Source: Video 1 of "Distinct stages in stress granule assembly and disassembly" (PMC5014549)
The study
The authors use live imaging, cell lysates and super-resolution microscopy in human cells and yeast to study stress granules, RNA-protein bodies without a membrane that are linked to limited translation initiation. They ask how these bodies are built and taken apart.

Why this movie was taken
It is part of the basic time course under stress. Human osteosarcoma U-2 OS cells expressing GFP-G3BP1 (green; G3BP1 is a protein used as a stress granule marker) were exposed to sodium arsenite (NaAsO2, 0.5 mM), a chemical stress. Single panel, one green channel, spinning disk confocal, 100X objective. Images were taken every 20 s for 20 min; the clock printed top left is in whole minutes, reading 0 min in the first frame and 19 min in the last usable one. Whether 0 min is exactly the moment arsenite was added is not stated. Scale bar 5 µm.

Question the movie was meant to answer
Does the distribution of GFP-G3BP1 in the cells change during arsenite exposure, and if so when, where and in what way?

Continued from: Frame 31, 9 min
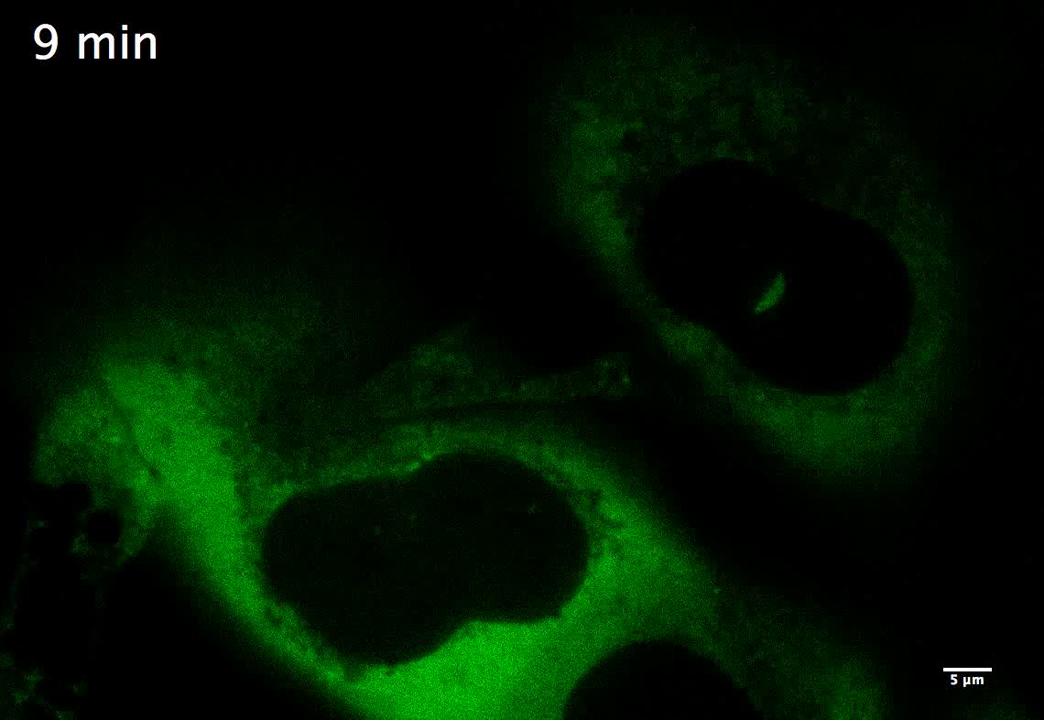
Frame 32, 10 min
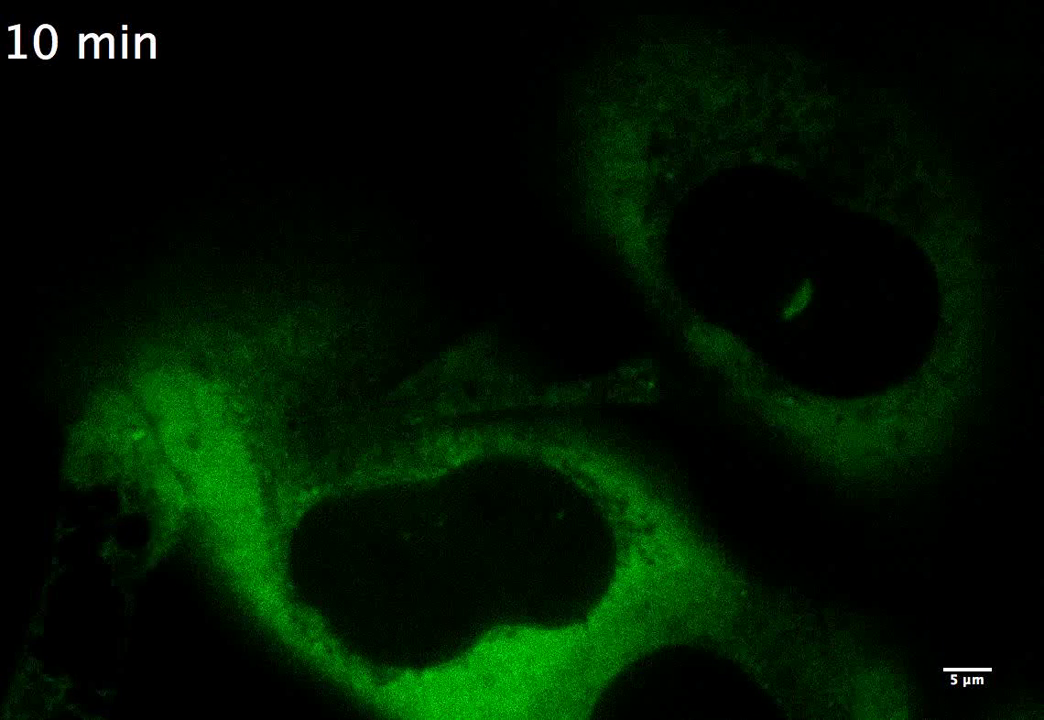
GFP-G3BP1 is still overwhelmingly soluble at 10 min, and the lower cell's candidate in the nuclear notch has not lasted. Its compact points have merged back into an even rim of cytoplasm, so they were more likely cytosol squeezed against the envelope, or a small cluster that left the plane or dispersed. The small dot at the edge of the dim cytoplasm on the same cell's far flank, however, keeps its place and contrast, which makes it the better candidate for a first granule.

Faint bright points also show elsewhere: a pair at the shoulder of the lower nucleus nearest the adjoining cell, and small dots around the upper cell's nucleus, which had given no candidates before. The adjoining cell's long-lived fleck is sharp again. Scattered, short-lived points could be G3BP1-mRNA clusters forming below the size at which they become stable, but organelle movement could produce them too. The densest cytoplasm stays bright and smooth, so there is no sign that the soluble pool is being drained. All the cells shift together, which is drift.

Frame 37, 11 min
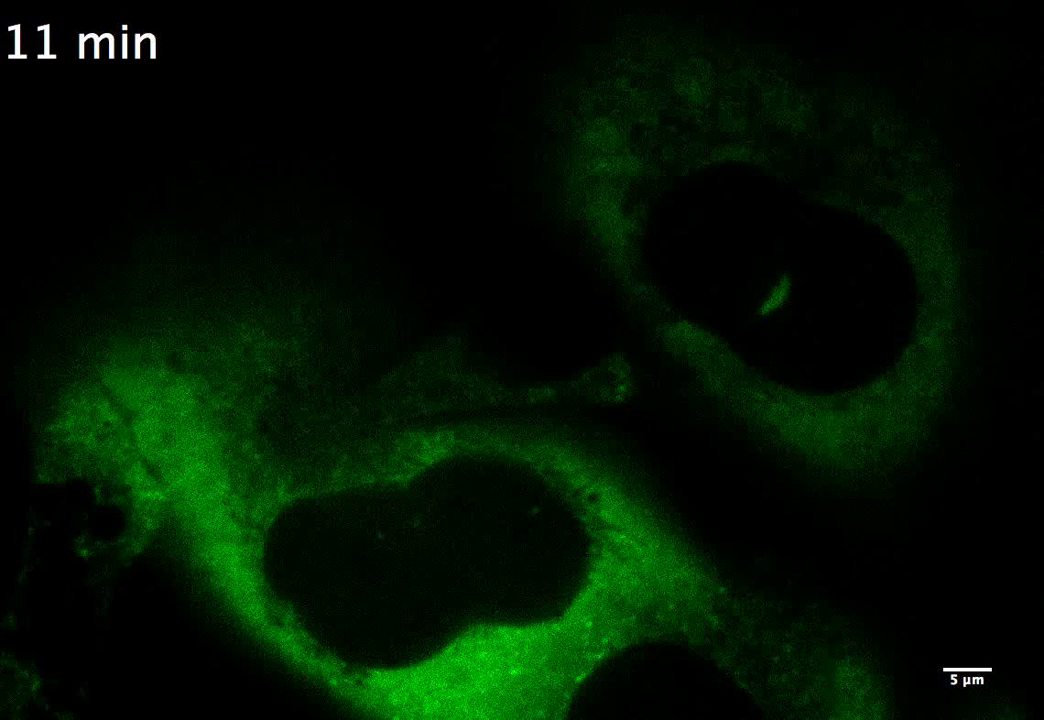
The lower cell now probably begins to assemble stress granules. The dot on its far flank has kept its place for well over a minute and become brighter, and compact GFP-G3BP1 points join it in cytoplasm that had stayed smooth: beside a dark, probably cell-free gap at the field edge and along the flank facing the upper cell. These others first show as the clock reaches 11 min and become more numerous and distinct over the next 40 s or so. Scattered points that accumulate fit nucleation better than the isolated flecks that misled me earlier. Ribosome-free mRNA has probably crossed the level at which G3BP1-RNA clusters can stabilise and grow, at many sites independently. The surrounding pool remains bright, so the points hold only a small share of the protein.

The adjoining cell also becomes grainier, and bright points sit in the tip of the strip, while the upper cell shows no convincing points. That contrast fits a lower threshold in cells with more G3BP1, although dim granules would be harder to see. All the cells drift together, so individual points still need following.

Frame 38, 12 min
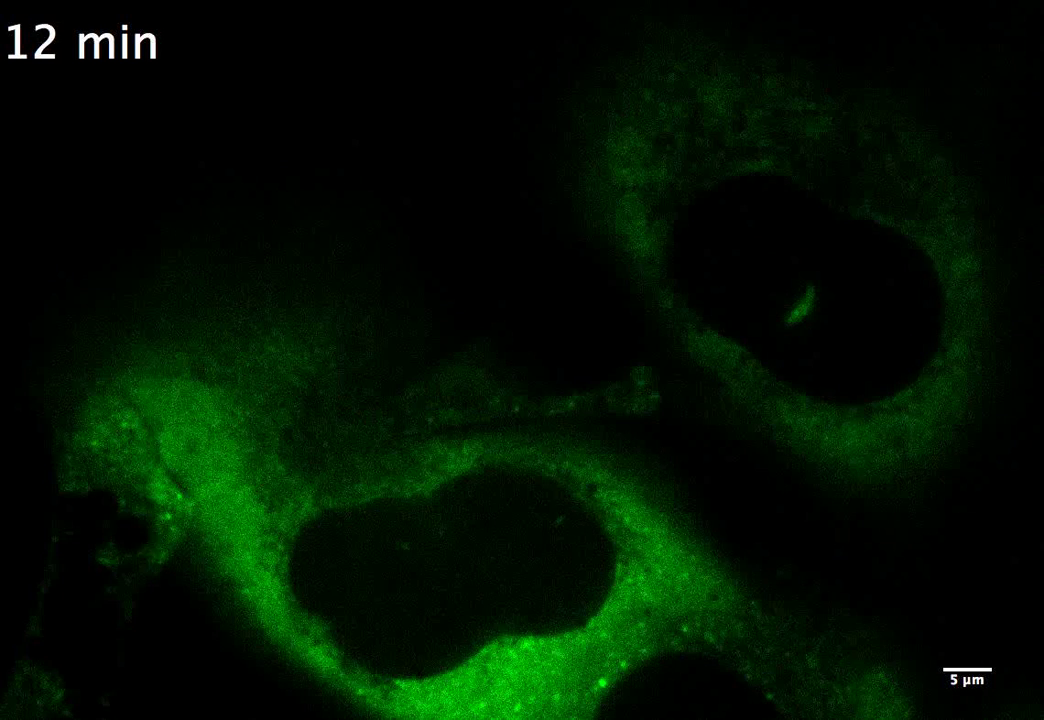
Stress granule assembly is now convincing in the lower cell and the adjoining one, because the GFP-G3BP1 points of the last minute have stayed and become brighter and rounder instead of dissolving as most earlier candidates did. The lower cell's brightest points lie beside the dark, probably cell-free gap at the field edge, with others along the flank facing the upper cell. The adjoining cell gains several near its border with the lower cell and its vacuole-like gaps. Drift prevents me from matching every point, but the populations persist in the same regions.

Many small clusters appearing at once suggest independent nucleation, with growth probably coming from more G3BP1 and ribosome-free mRNA joining; I see no clear fusion. The adjoining cell is dimmer than the lower one yet condenses with it, and the lower cell's bright arm is still smooth, so local reporter level alone does not set the timing. The upper cell, the dimmest, still lacks convincing granules, so a contribution from G3BP1 level is not excluded. The bright cytoplasm elsewhere shows that most G3BP1 remains soluble.

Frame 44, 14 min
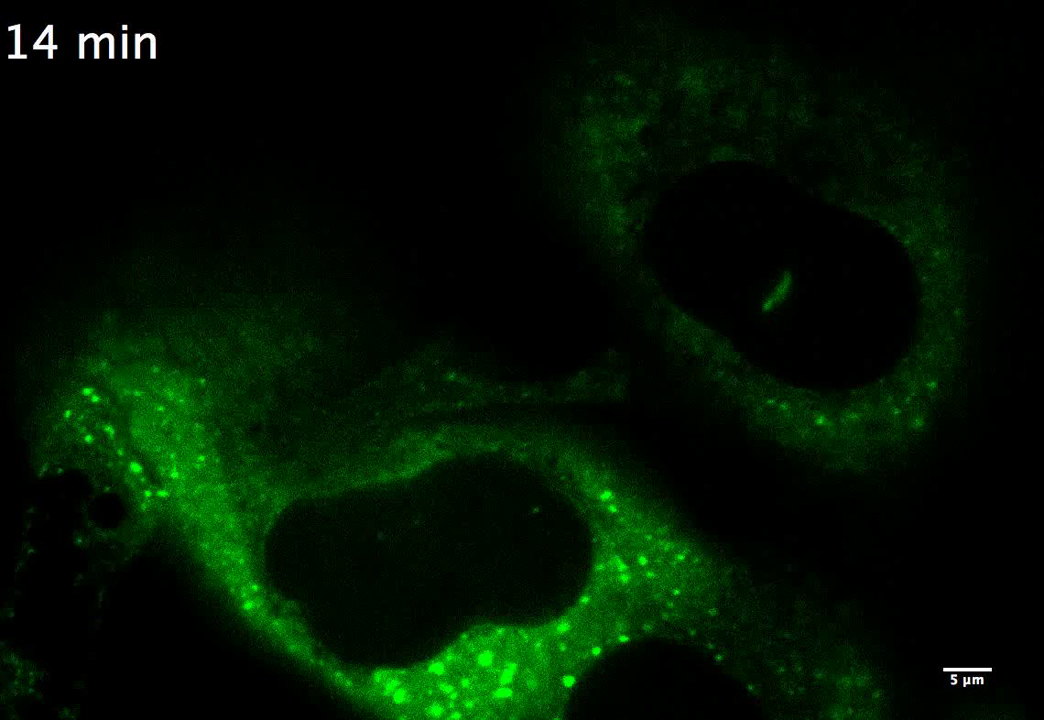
Stress granules now grow rapidly in the lower and adjoining cells, and the upper cell has begun to assemble them too. In the lower cell, fine GFP-G3BP1 points multiply on the flank facing the upper cell and enlarge first in the dense cytoplasm between the nucleus and the cell-free gap at the field edge, some to about 1 µm. The arm beside the adjoining cell, smooth at 12 min, becomes dotted mainly in the last 40 s or so. One cell therefore does not condense everywhere at once, and since the arm is brighter than the flank, G3BP1 concentration alone is unlikely to explain the order.

Growth probably reflects continued recruitment of G3BP1 and ribosome-free mRNA; small granules may also be merging, but drift prevents me from following a fusion. The cytoplasm between granules looks slightly dimmer in places, hinting that the soluble pool is being drawn down, though much remains.

The upper cell's points gather along the side of its nucleus facing the lower cell, so its earlier lack of granules was a delay, not resistance. The dots within the lower nucleus do not grow, consistent with envelope infoldings.

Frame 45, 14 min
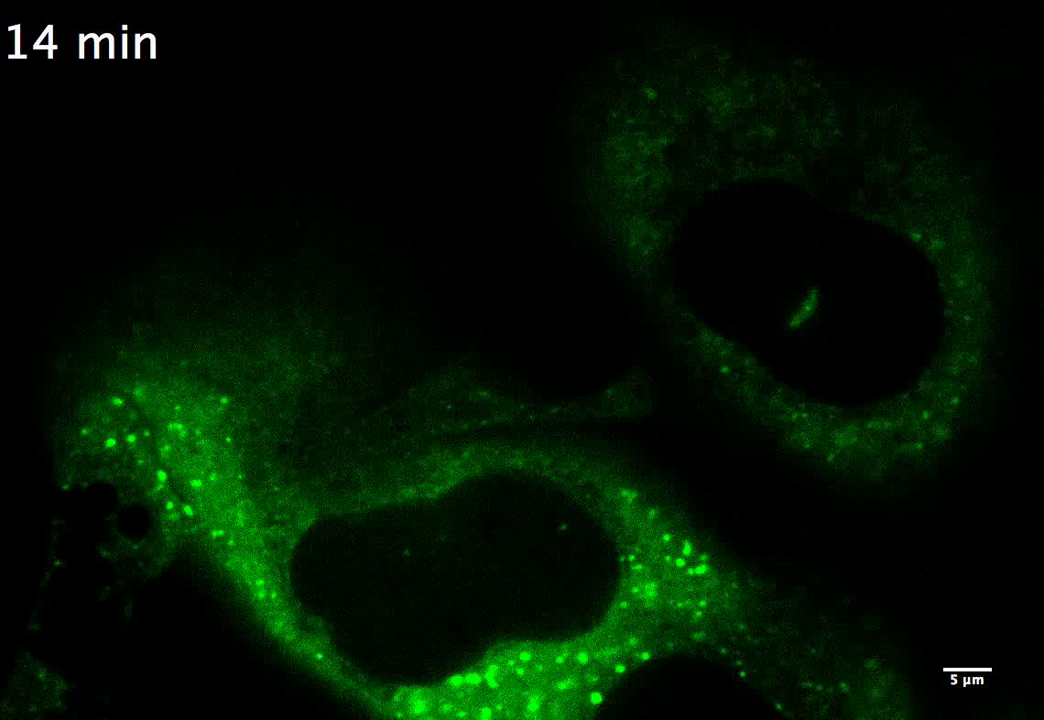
Stress granules in the lower and adjoining cells now persist as lasting bodies, and granule formation spreads into cytoplasm that was previously smooth. Allowing for drift, a bright granule at the margin of the cell-free gap and two smaller ones near it keep almost the same places relative to the nucleus. Most earlier flecks did not, so G3BP1-RNA assemblies of this size are probably stable and diffuse little through crowded cytoplasm. The arm beside the adjoining cell gains distinct granules, and those on the flank facing the upper cell form a tighter group. That grouping could precede fusion, but I see no merger.

The rim above the lower nucleus still lacks compact granules, so condensation within this cell remains uneven. The upper cell's points stay small, with some now on other sides of its nucleus, but those facing the lower cell have not clearly grown. It therefore still lags. Bright cytoplasm between granules shows that much G3BP1 remains soluble.

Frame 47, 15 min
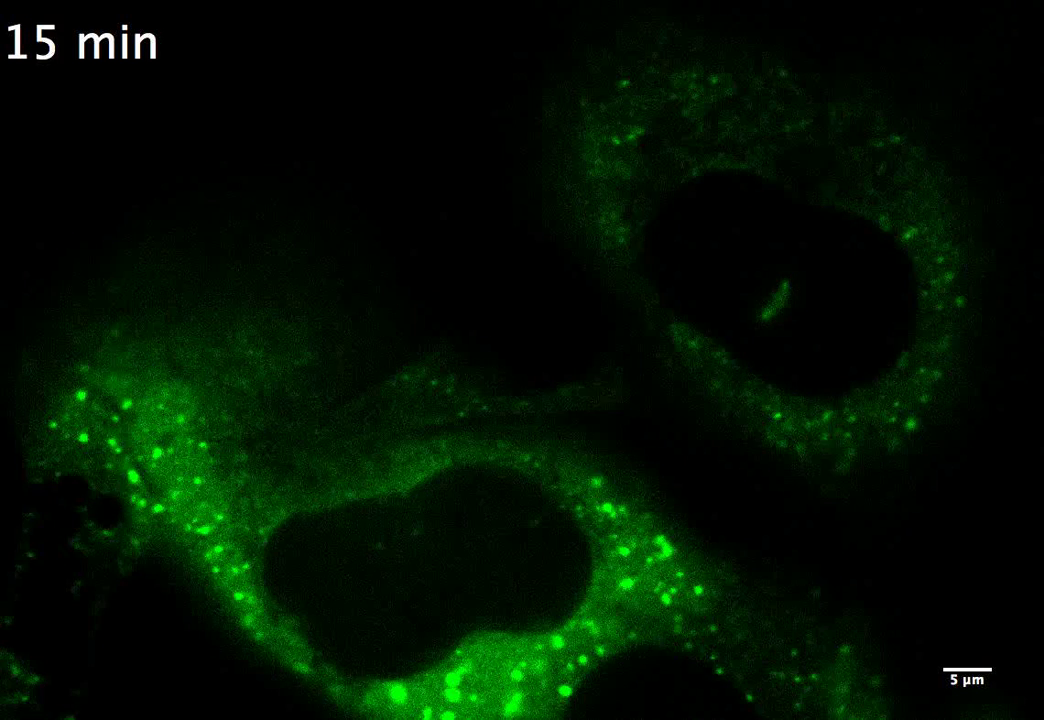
Stress granules in the lower cell are probably shifting from mainly nucleating to coarsening. In the dense cytoplasm between the nucleus and the cell-free gap, many small GFP-G3BP1 bodies give way over about 40 s to fewer, larger ones, although the part of this region in view changes slightly. Some are elongated or touch in pairs, and an irregular clump has formed on the flank facing the upper cell. This fits granules meeting and merging, but I cannot follow one fusion from start to finish. Faded dots in the lower nucleus suggest a small focus change, which could also alter which granules are seen.

Nucleation continues elsewhere. The arm beside the adjoining cell becomes dotted further along its length, and fine points reach the flank end of the perinuclear rim, the rest of which stays smooth. The upper cell's points are now brighter and sharper on several sides of its nucleus, so it is following the same course with a delay. Haze between granules shows that a soluble pool remains to feed growth.

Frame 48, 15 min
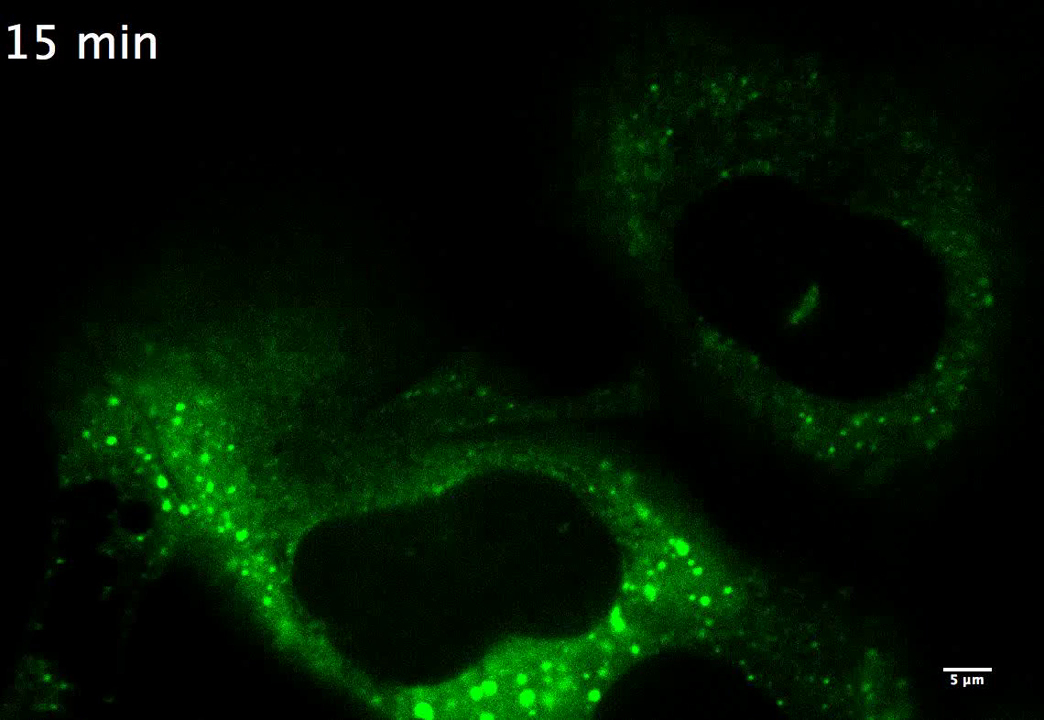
Stress granules in the lower cell continue to coarsen, and condensation probably now reaches the perinuclear rim, which had stayed smooth longest. Allowing for drift, a touching pair of GFP-G3BP1 granules in the dense cytoplasm between the nucleus and the cell-free gap is probably the same pair, turned to a new angle but still separate, so contact need not lead to immediate fusion. The irregular clump on the flank facing the upper cell seems to have given way to a more compact body, as liquid-like merging would predict, while a large elongated granule now presses against the nuclear edge nearby. It could be a merger product, or a granule that moved into the plane.

Fine points appear along the rim and sharpen in the thin strip between the main cells. The one in the nuclear notch needs to persist, since a candidate there dissolved earlier. The upper cell's granules remain small, so recruitment there still lags. Haze between granules shows that soluble G3BP1 remains.

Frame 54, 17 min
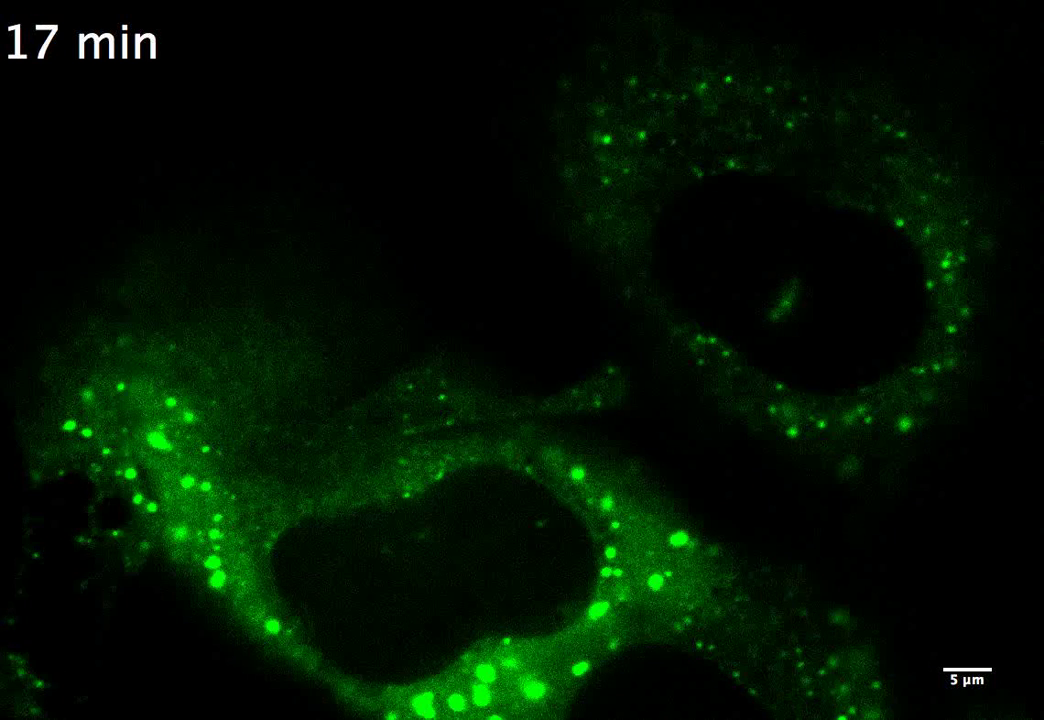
Stress granules in the lower cell now coarsen along the arm beside the adjoining cell, where many small GFP-G3BP1 bodies give way to fewer, larger ones over about 2 min. Merging now has its best evidence. In the dense cytoplasm beside the cell-free gap, the touching pair followed earlier has become one oval body after 20 s. Near the nuclear end of the arm, a large granule touches a smaller one and 20 s later only one rounded body remains. Further along, a tight cluster becomes two larger bodies. Rapid rounding would suggest a liquid-like outer layer, though a partner could have left the plane. Continued recruitment of G3BP1 and mRNA probably adds to growth.

The flank facing the upper cell coarsens too, while the perinuclear rim keeps only fine points. The upper cell's granules are now larger and sharper all around its nucleus, so its recruitment is catching up. Its cytoplasm between granules has dimmed, as has the nuclear fold, which fits a shrinking soluble pool, although bleaching or focus could contribute.

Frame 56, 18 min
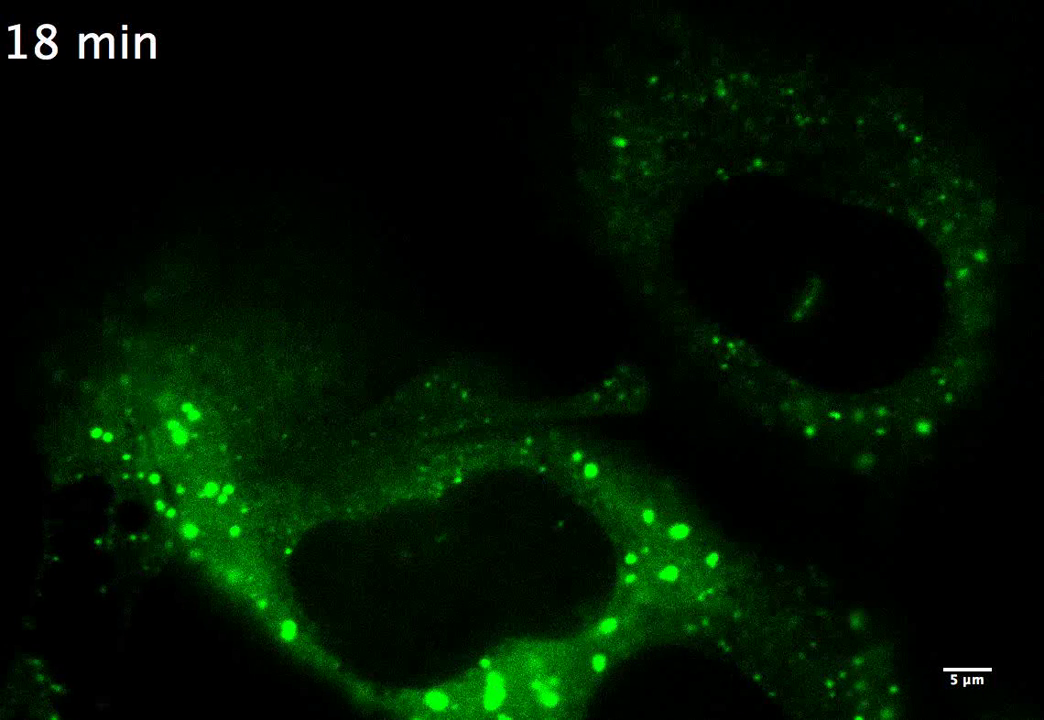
Stress granules in the lower cell keep coarsening, and the flank facing the upper cell now gives the clearest sequence suggesting fusion. Two GFP-G3BP1 granules there approach, touch after about 20 s, and are replaced by one compact body 20 s later. Rapid merging fits mobile, liquid-like surfaces, although one plane cannot show the join itself. A pair in the dense cytoplasm between the nucleus and the cell-free gap joins into an elongated mass that has not rounded up, so some granules relax slowly or merely adhere.

In the arm, a touching pair blurs and fades within 20 s, probably by leaving the focal plane. Lost partners there are therefore weaker evidence of fusion than my last note implied. A granule near the outer flank brightens sharply, by recruitment or by moving into focus.

The perinuclear rim keeps only fine points. The upper cell's granules persist but do not clearly grow, and haze between granules shows that soluble G3BP1 remains in both cells.

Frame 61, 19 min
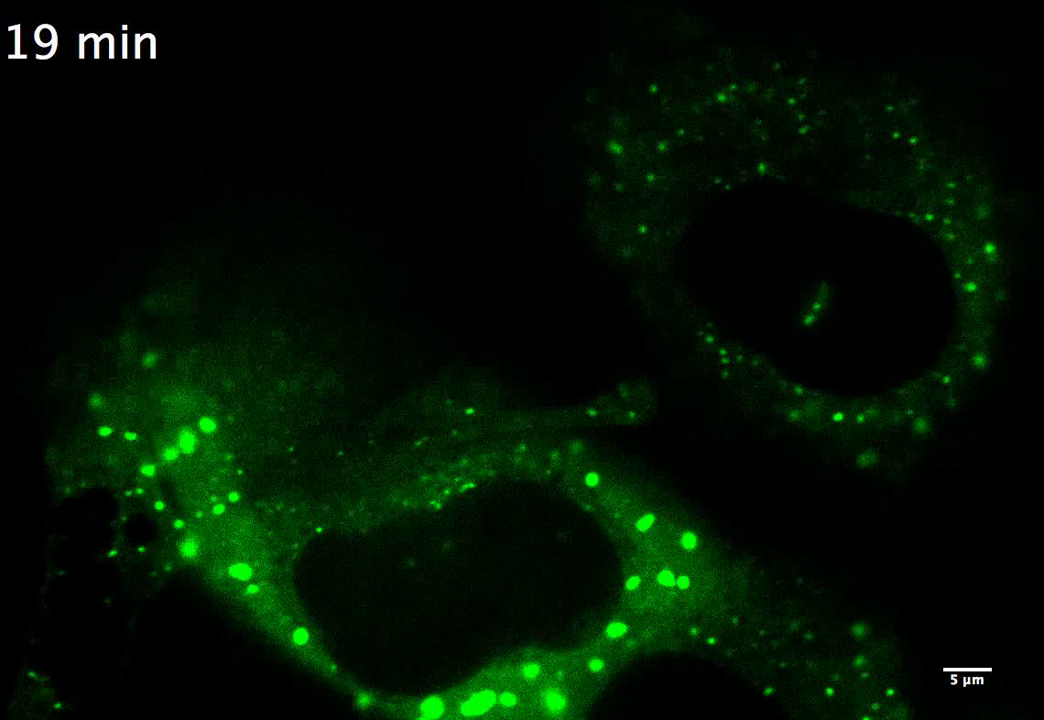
Stress granules in the lower cell keep colliding, and the outcomes differ. In the arm, the pair that had blurred out of the plane appears to return as one elongated, two-lobed GFP-G3BP1 body, which is round 20 s later, a probable fusion with fast relaxation. Nearby, two other large bodies touch for at least 20 s and then separate, and a tight trio resolves into spaced granules. The elongated mass between the nucleus and the cell-free gap stays elongated throughout, so its parts relax slowly or merely adhere. One pair at the nuclear edge facing the upper cell draws together into a single oblong body, another probable fusion.

The upper cell's granules stay under about 1 µm for the most part and do not clearly grow. Its nuclear fold now looks beaded, as expected if cytoplasm trapped there is condensing too.

By the end, arsenite-exposed cells have gone from soluble G3BP1, through a lag of about 11 min, to scattered nucleation and coarsening. The signal between granules has fallen by roughly 30% since onset, while the total signal around the nuclei has changed less, so part of the soluble pool has probably moved into granules. The remaining haze shows that partitioning is incomplete.

